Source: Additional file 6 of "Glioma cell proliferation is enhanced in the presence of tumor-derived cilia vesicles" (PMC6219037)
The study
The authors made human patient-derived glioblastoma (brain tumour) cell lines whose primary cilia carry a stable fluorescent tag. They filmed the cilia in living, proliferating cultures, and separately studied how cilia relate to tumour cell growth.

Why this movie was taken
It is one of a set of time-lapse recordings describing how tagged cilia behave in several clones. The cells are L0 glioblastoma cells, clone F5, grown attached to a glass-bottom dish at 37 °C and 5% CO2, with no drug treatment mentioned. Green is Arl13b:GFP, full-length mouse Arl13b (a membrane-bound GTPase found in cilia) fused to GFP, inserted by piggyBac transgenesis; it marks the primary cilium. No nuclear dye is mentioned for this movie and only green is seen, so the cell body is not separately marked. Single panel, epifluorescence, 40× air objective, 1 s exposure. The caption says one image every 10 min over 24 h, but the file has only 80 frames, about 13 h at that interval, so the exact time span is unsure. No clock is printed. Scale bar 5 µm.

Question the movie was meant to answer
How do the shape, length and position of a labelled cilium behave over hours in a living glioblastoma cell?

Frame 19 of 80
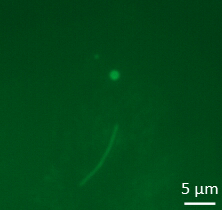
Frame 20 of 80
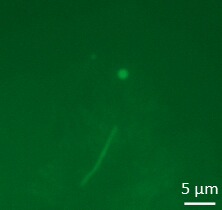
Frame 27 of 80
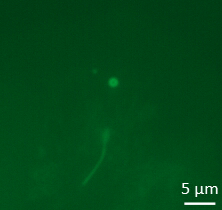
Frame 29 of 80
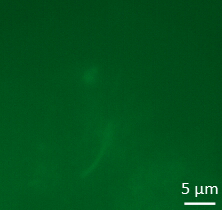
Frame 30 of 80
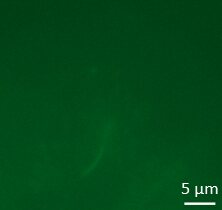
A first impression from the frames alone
Two separate shortenings of about 5 µm each leave the remaining Arl13b membrane brighter, like an elastic membrane extension recoiling. Seen, with measurements from the notes: about 5 µm is lost within one interval at frames 15-16 and again after frame 61. Each time the remaining shaft, or its outer arm, brightens per length and the summed Arl13b:GFP does not fall. Before the second loss the outer arm is dimmer than the basal shaft and ends in a small brighter dot. Only the first event releases a body, so sudden shortening does not need bulb loss. Established: ordinary axoneme resorption is far slower. Inference: some of the visible length is membrane extended beyond the axoneme, so Arl13b length may overstate axoneme length. Tilt also conserves widefield signal and remains a rival.

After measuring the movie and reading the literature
Cilium shortens suddenly and its membrane label concentrates
In one tumour-cell cilium, two sudden shortenings of about 4 and 5 µm, each within ten minutes, left the fluorescent membrane label packed into the shorter shaft rather than lost, but what pulled it in and whether the lost length had a microtubule core were not tested.

No test in this movie can tell empty ciliary membrane from membrane around microtubules, and none can show elasticity: there is no live tubulin label, no z-stack and one image per ten minutes. What follows is limited to one cilium in one cell.

That cilium shortens abruptly twice. As its swollen tip comes free (frames 15-16) the shaft goes from 15.2 to 11.7 µm. Seven and a half hours later (frames 61-62) it goes from 22.2 to 17.1 µm, base in place, with no released body seen. Each takes one ten-minute interval (clock).

In both of the two events the remaining label is denser: 1.7-fold and 1.4-fold for the whole shaft. In the second, the outer arm halves in length, its density rises 1.6-fold and its sum falls 14%. A reference dot is steady. The first event's sum rises 21-33%, more than simple conservation, and its width grows a little; sums elsewhere swing up to 30% with no shortening, so I lean on density, not on totals. The first loss is nearer 4 than 5 µm, and the brighter tip dot reported before the second is not found.

Tilt explains the second event poorly: the arm would rise about 9 µm, yet its tip stays as sharp, 0.62 then 0.60 µm, while blurred tips read up to 1.3 µm. Cutting off would remove signal. Contraction with retained membrane is the best account, about 75%.

The cause stays open. The arm is dim and flexible, and in one fixed cell of another clone acetylated tubulin fades towards the tip, which suits a thin membrane extension. But other fixed cilia have tubulin along most of the shaft, lacking only in bulbs or puncta, which favours a microtubule core that shortens with its membrane. The minimum speed overlaps Chlamydomonas resorption and exceeds mean gradual mammalian loss.

Among five other movies, one shows a one-interval collapse with equal signal on a poor background, and one a collapse over six intervals with signal kept; the rest show no such case, two of them only viewed.

The source paper reports extension, retraction, tip release and one rapid retraction, and credits Arl13b overexpression with membrane extension. It measures no intensity and its figure ends before the second event. The nearest outside paper reports sudden loss by shedding. What remains new is small: retained, concentrated label in two shortenings of one cilium. A tubulin co-label with fast z-stacks would decide.

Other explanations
Within real contraction: fast axoneme shortening with membrane following (about 45%). For: conserved label expected; Chlamydomonas resorbs at 0.3-0.7 µm/min (PMC6699714), overlapping the bound here; fixed images show tubulin in most of the shaft. Against: faster than mean gradual loss in mammalian cells (0.08 µm/min).
Outside it (about 25% together): fold, coil or buckling below resolution, about 10% (against: even 1.6x brightening, unchanged width). Tilt, about 7%: event 2 would need about 9 µm of rise, yet tip FWHM stays 0.60 µm with a 40x/0.95 lens; the same measure reads 0.9-1.3 µm at blurred tips in frames 27-33. Event 1 tip widens slightly, so a small tilt there is open. Focus or gain, about 4%: sums swing by up to 30% without shortening, but dot readings are steady at both events. Excision of the missing length, about 2%. Mixed or new Arl13b delivery in the interval, about 2%; could explain the rise in event 1.

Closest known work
Nearest: PMC6219037 (source, opened by passages): same cilia, extension, retraction, tip release and one rapid retraction after release. Left as new: the label is kept and concentrated, and a second shortening in this cilium without a seen release.
PMC6699714 (opened by passages): one-frame shortening of mammalian cilia by membrane GFP; there length is shed, including partial shedding with tubulin; here label is retained.
PMC12324684 (opened by passages): CCDC66-depleted cilia fluctuate in length and shed vesicles; no label-retention test in the passages read.
PMC4518615 (opened, abstract): Arl13b-GFP lengthens zebrafish cilia and lowers tubulin acetylation; same caution on the marker, no shortening, and it warns that acetylated tubulin may under-report axoneme.
PMC11980590 (opened by passages): Rab8 tubular membranes from the ciliary pocket, not the tip.
Search openings only: PMC8789910, PMC7615206 (review: neuronal cilia lengthen or retract in minutes to hours; local concentration on shortening).

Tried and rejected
Tracing fails in defocused frames (41-44, 54-56, 66-69, 74-76); unused. Whole-movie conservation of GFP rejected as a test, since focus swings the sum about twofold. Bulb membrane returning to the shaft rejected: bulb does not dim. Null distribution in a check kept only as weak evidence because its dot tracker locked onto the wrong objects. Additional file 13 late sums saturate; Additional file 9 merges shaft and bulb before frame 73, so no ratio is taken. Claim that ordinary resorption is 'far slower' narrowed: true of mean mammalian gradual loss, not of Chlamydomonas. Earlier wording that only one tubulin image exists was wrong; Additional file 1 and Fig. 5 are now opened.

